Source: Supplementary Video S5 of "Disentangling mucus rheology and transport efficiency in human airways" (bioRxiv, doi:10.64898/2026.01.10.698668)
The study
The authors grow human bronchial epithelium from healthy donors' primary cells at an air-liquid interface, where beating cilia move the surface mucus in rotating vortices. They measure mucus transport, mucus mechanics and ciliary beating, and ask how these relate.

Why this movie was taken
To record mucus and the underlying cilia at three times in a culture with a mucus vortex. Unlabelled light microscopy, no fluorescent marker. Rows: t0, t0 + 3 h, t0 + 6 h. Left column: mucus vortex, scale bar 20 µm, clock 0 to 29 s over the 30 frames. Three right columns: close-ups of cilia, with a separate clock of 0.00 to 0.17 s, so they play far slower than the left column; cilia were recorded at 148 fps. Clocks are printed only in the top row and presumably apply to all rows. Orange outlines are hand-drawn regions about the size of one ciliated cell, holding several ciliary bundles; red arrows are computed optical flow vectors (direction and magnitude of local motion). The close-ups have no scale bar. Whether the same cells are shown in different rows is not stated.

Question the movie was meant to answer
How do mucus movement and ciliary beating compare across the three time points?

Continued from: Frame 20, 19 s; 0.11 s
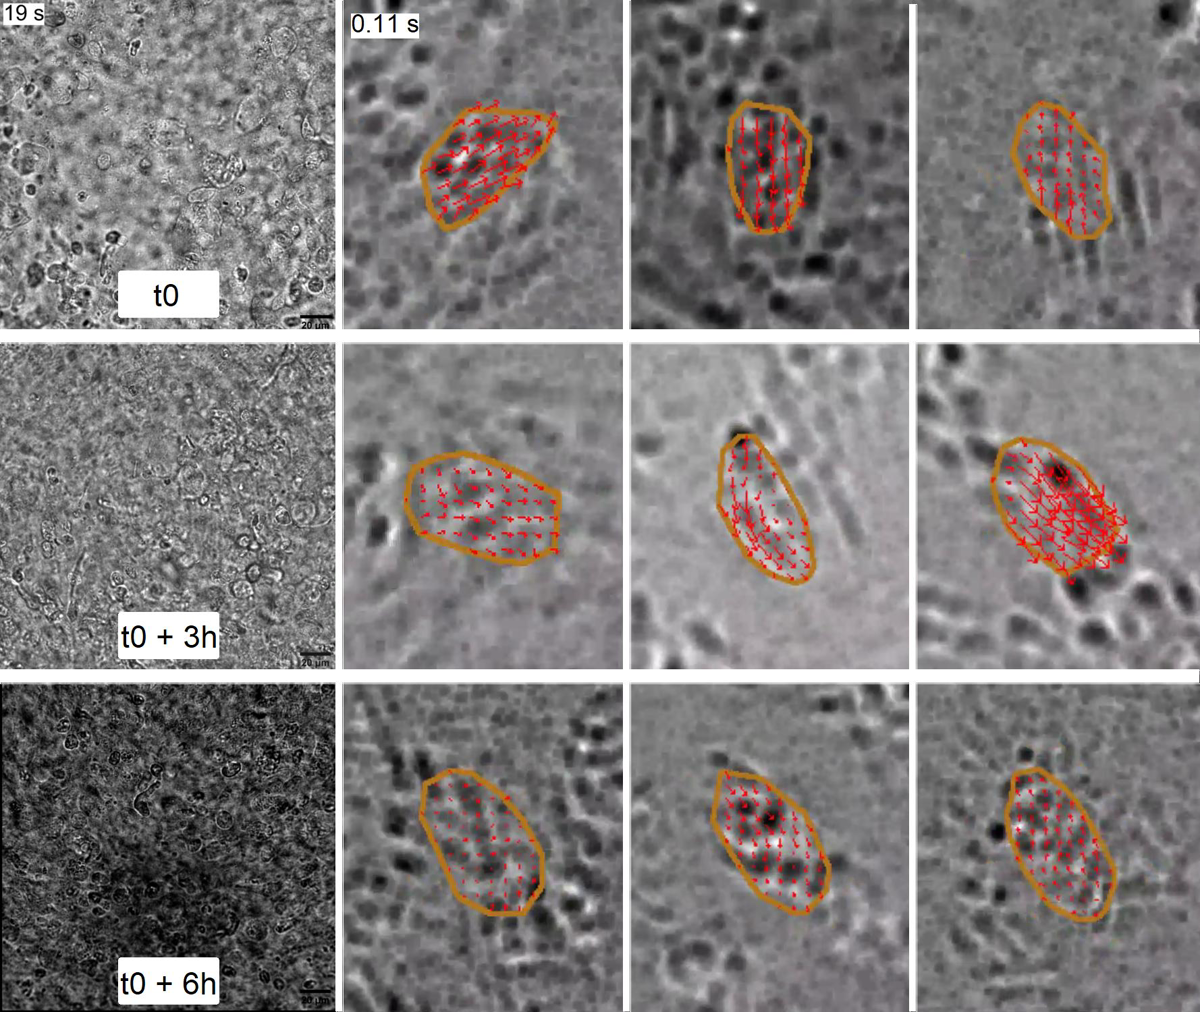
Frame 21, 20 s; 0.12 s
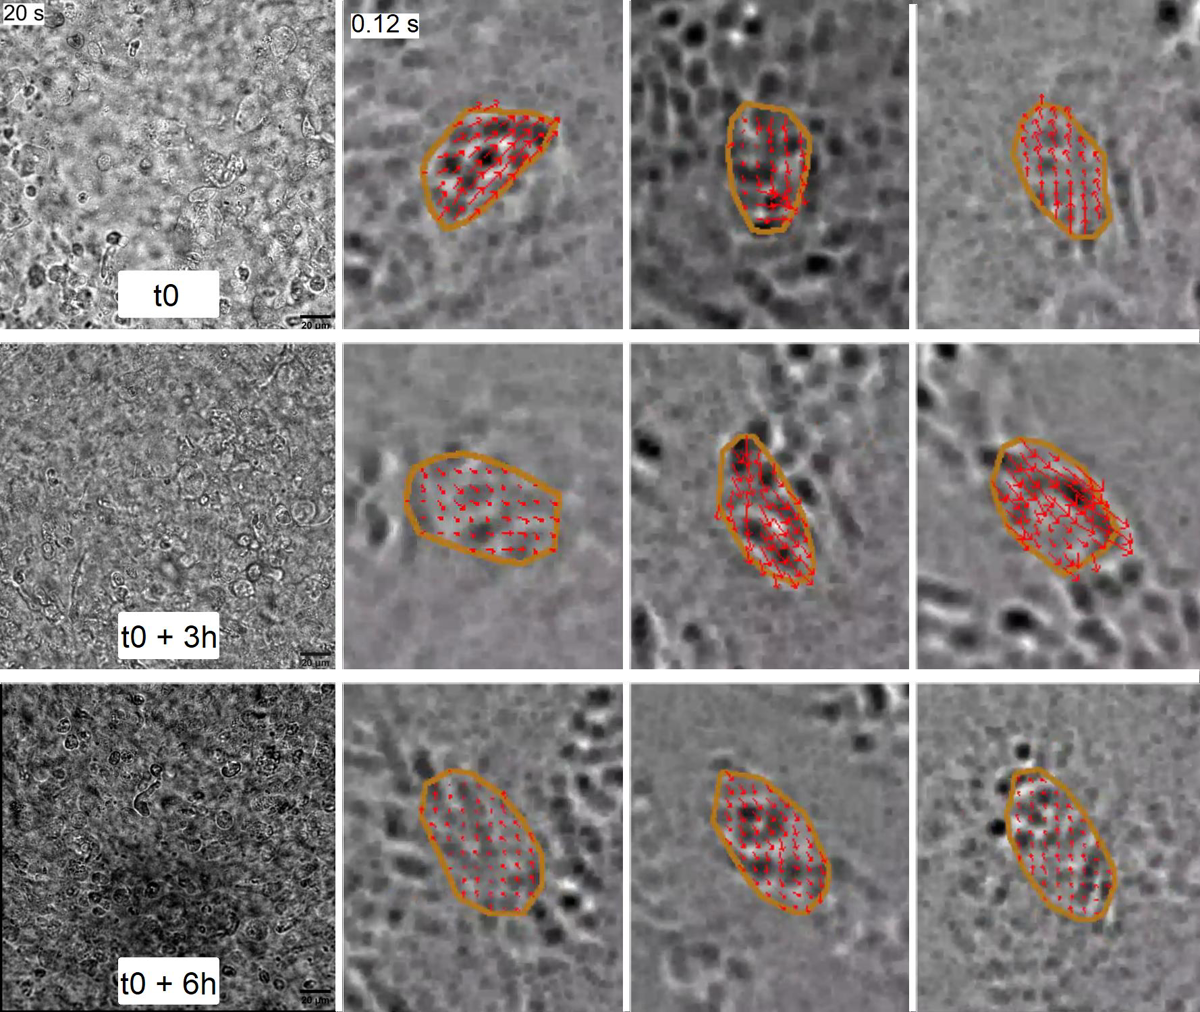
The cilia advance by about one camera interval, and the 3 h cells show a stroke spreading through a cell. In the middle 3 h cell, motion that was strong along one side now involves nearly every bundle and is faster. The bundles change from faint streaks to compact dark spots as they speed up, probably because the cilia swing upright and are seen end-on mid-stroke, although a focus change could contribute. In the third 3 h cell, fast motion reaches the lagging end while part of the interior slows, so its bundles again act in sequence rather than together.

At t0, the third cell's sweep strengthens and the first continues. The middle cell's strong, uniform sweep loses strength and order, probably as it nears a turn.

At 6 h, the first cell turns and starts weakly back, the middle strengthens its modest sweep and the third keeps its gentle return, so they still cycle with less motion. Even in 1 s, the mucus turns by about half a degree at t0 and 3 h, just under 1 µm at 100 µm from the centre. It shows no measurable shift at 6 h.

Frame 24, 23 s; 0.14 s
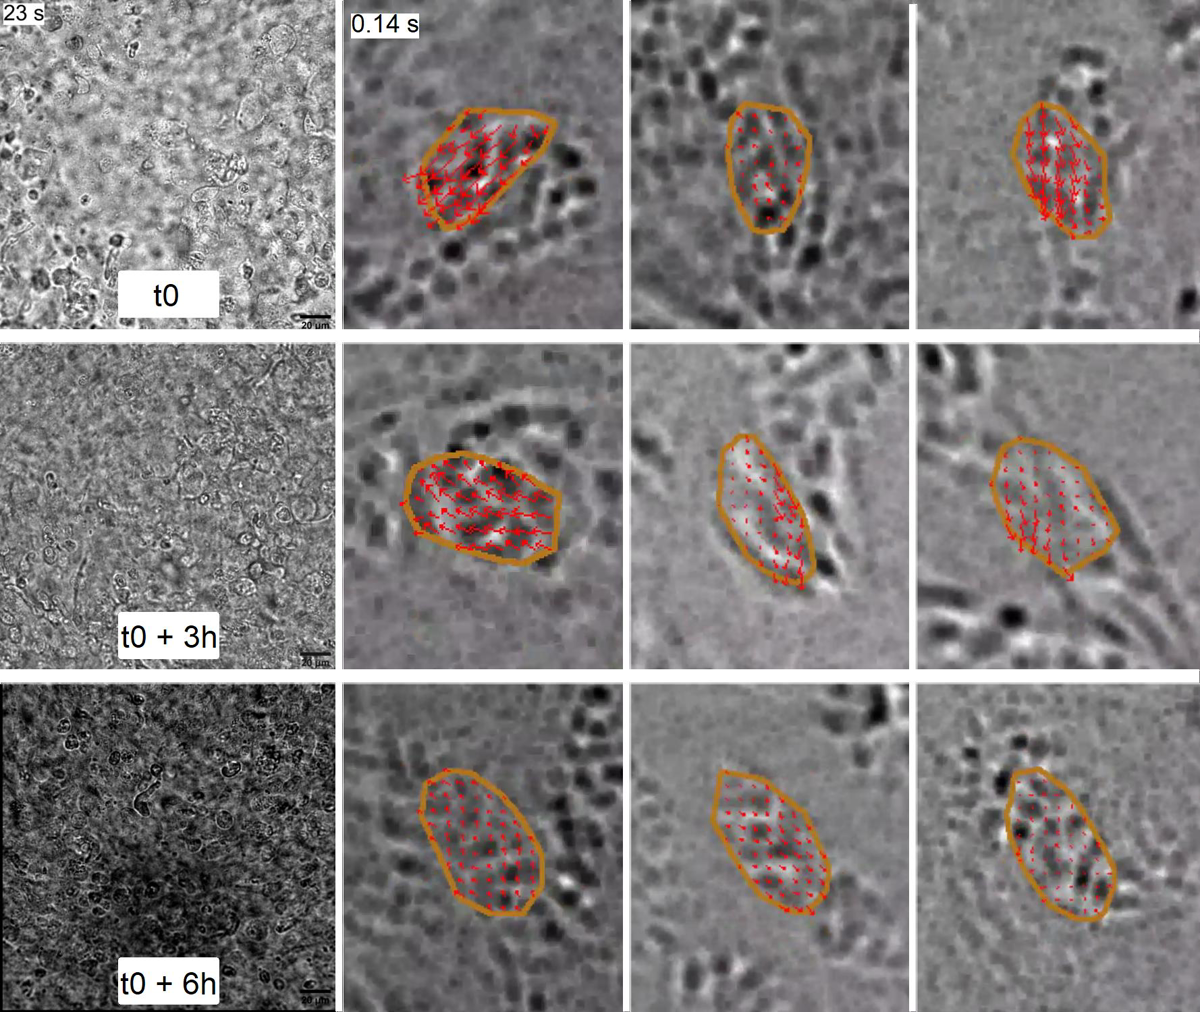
The cilia pass another turning point, and bundles start and stop in sequence. In the first 3 h cell, motion fades almost to nothing. The reverse stroke then starts at one end and recruits the whole cell within about 14 ms. The middle 3 h cell stops in the opposite sense: its trailing bundles quiet while leading ones still sweep. Bundles blur at these turns and sharpen into dark spots during the fast sweeps, supporting cilia leaning at stroke ends and upright mid-stroke.

The first t0 cell nearly halts and then sweeps strongly back. The third flips into a fast stroke like the one that began near 0.07 s, giving a cycle of roughly 70-80 ms (12-14 Hz, from one repeat). The middle t0 cell's disorder was brief: it swept coherently again before slowing and weakly turning.

At 6 h, the middle cell's sweep peaks near 0.13 s and eases, repeating its sweep near 0.02 s after about 0.11-0.12 s. That is only 8-9 Hz, so its beat is slower as well as weaker. The first moves gently and the third nearly stops. In 3 s the t0 and 3 h mucus turns by over 1°, less than 0.1 µm per beat at 100 µm from the centre; 6 h bodies stay put.

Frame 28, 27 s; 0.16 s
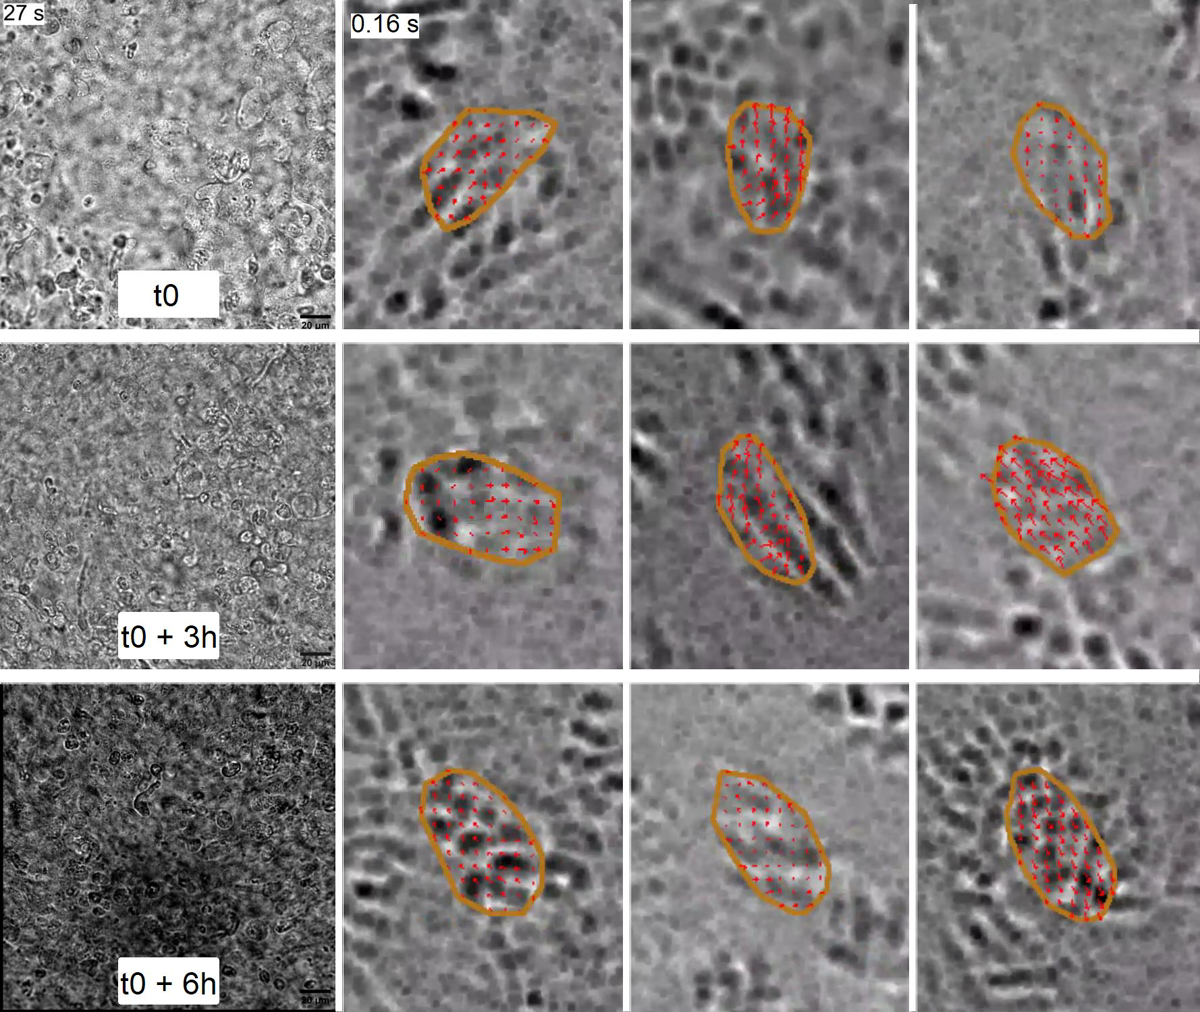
The cilia are ending fast strokes and turning, and the third t0 cell repeats an entire sequence from one cycle earlier. Its strong sweep again fades first at the trailing end, lingers at the leading end, then gives way to near stillness, so the beat is stereotyped. The first t0 and first 3 h cells also end fast sweeps and begin to turn back. Fast sweeps recurring in one direction support a power and recovery pair, though which stroke pushes the mucus remains unproven.

The middle and third 3 h cells turn weakly and then accelerate over about 20 ms. Rods beside the middle 3 h cell lengthen as its motion builds, so not every bundle there is upright mid-stroke; neighbours probably differ in phase.

At 6 h, the third cell builds from near stillness to a coherent sweep that repeats its sweep near 0.06 s after about 0.10-0.12 s, a slow 9-10 Hz. The middle cell begins an uneven turn. Their dyneins still drive beating, yet 6 h bodies hardly move, while the t0 and 3 h mucus turns by about 2° in these 4 s.

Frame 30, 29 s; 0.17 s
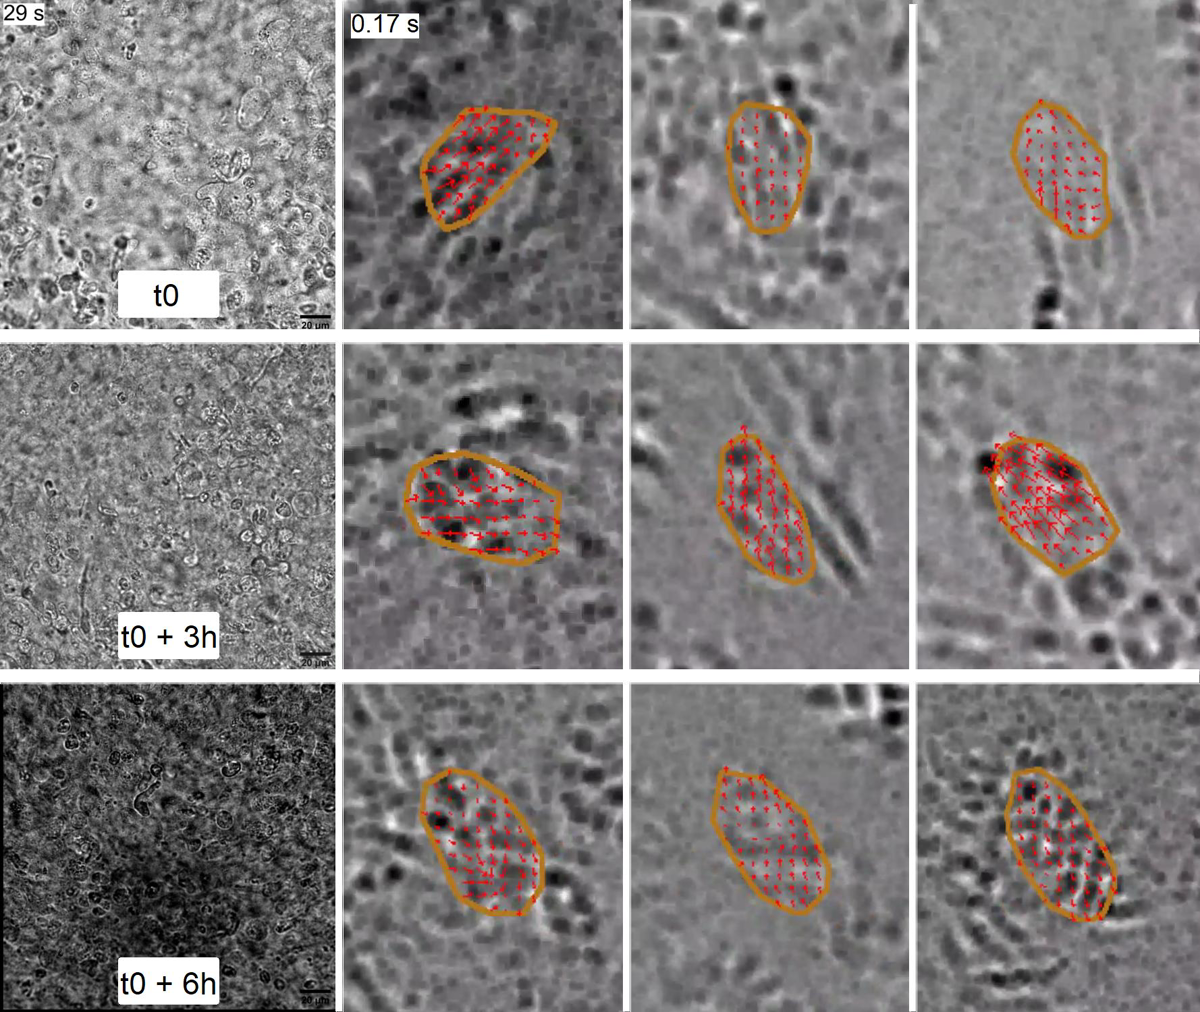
The cilia are still beating at all three times as the recording ends. The first t0 and first 3 h cells build their turns into coherent sweeps within about 14 ms. In the first 3 h cell, motion starts at the leading end and then recruits the rest, again staggering the bundles, and reaches only about half the speed of its preceding sweep, as a recovery stroke might. The third 3 h cell moves fastest, while the middle t0 cell's sweep fades.

At 6 h, the middle cell gains a modest coherent return and the first reverses into its other stroke, about 0.12 s after its last such turn. Dyneins remain active, but the beat is slower and its peak motion lower than at t0 and 3 h.

By now the t0 and 3 h mucus has turned by about 14° since the start, while 6 h bodies have moved only about 0.2 µm. Transport is therefore nearly lost at 6 h without ciliary arrest. Stiffer mucus, poorer coupling or weaker strokes could explain this; three possibly different cells per time, followed for 0.17 s, cannot separate them.

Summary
Dynein-driven cilia on multiciliated cells push surface mucus through repeated strokes; net transport depends on stroke asymmetry, alignment between cells and the mucus's resistance. From 0.00 to 0.17 s, all nine cells moved back and forth. Five of the six t0 and 3 h cells repeated their strokes every 70-100 ms (10-14 Hz); the middle t0 cell was slower. The three 6 h cells took about 100-140 ms (7-10 Hz), with roughly half the peak motion. The ranges allow for the printed clock and 148 fps disagreeing slightly. Over 29 s, the t0 and 3 h mucus rotated in the same sense as a nearly solid disc around a centre in view, at about 0.5° per second and up to roughly 1 µm/s near the field's edge. The 6 h bodies moved about 0.2 µm in total. Mucus transport was therefore nearly lost while a slower beat persisted, with the cause unresolved.

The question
The movie answers largely. Mucus turns by about 14° at t0 and 3 h but is almost stationary at 6 h: compare 0, 10 and 29 s. These fields show no clear slowing between t0 and 3 h; the loss appears by 6 h. Cilia beat at all three times, with strong sweeps at t0 and 3 h (0.06, 0.11, 0.14 s) and slower, gentler ones at 6 h (the middle cell at 0.02 and 0.13 s, the third at 0.06 and 0.16 s). Ciliary arrest does not explain the stationary mucus. Nor does beat frequency alone: it falls by about a third, while mucus speed falls more than 50-fold. Whether stroke length also shrinks is unclear. Limits: three possibly different cells per time, one or two cycles each, close-ups without scale bars, repeated images in the first t0 and first 6 h cells, and flow estimates that depend on contrast.

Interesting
1. Bundles within one cell appear staggered, as in the middle 3 h cell at 0.14 s, by at most about one camera interval on average. Hydrodynamic coupling or a metachronal wave could cause this, but dark bundles leaving the trailing end would look similar. Moderately sure of the stagger, unsure of the cause. Test with phase maps over many cycles at a higher frame rate, then changed liquid viscosity.

2. Some cells sweep about twice as fast one way: the third 3 h cell at 0.04 and 0.11 s, and the first 3 h cell at 0.07 and 0.14 s, against slower opposite motion between. These could be power and recovery strokes. Sure of unequal flow, unsure of the assignment. Test with side-view high-speed imaging and tracer beads near the tips.

3. At 6 h, a slower beat persists beneath nearly stationary mucus. Stiffer or drier mucus could load the cilia and resist transport: in other human airway cultures, raising viscosity with dextran lowered beat frequency by about 9-17% (PMC5153504). Poor tip engagement or adhesion to the epithelium could also uncouple them. Fairly sure of the coexistence, unsure of the cause. Test by imaging the same cells before and after rehydrating or washing off mucus, with bead microrheology and periciliary depth measurements.

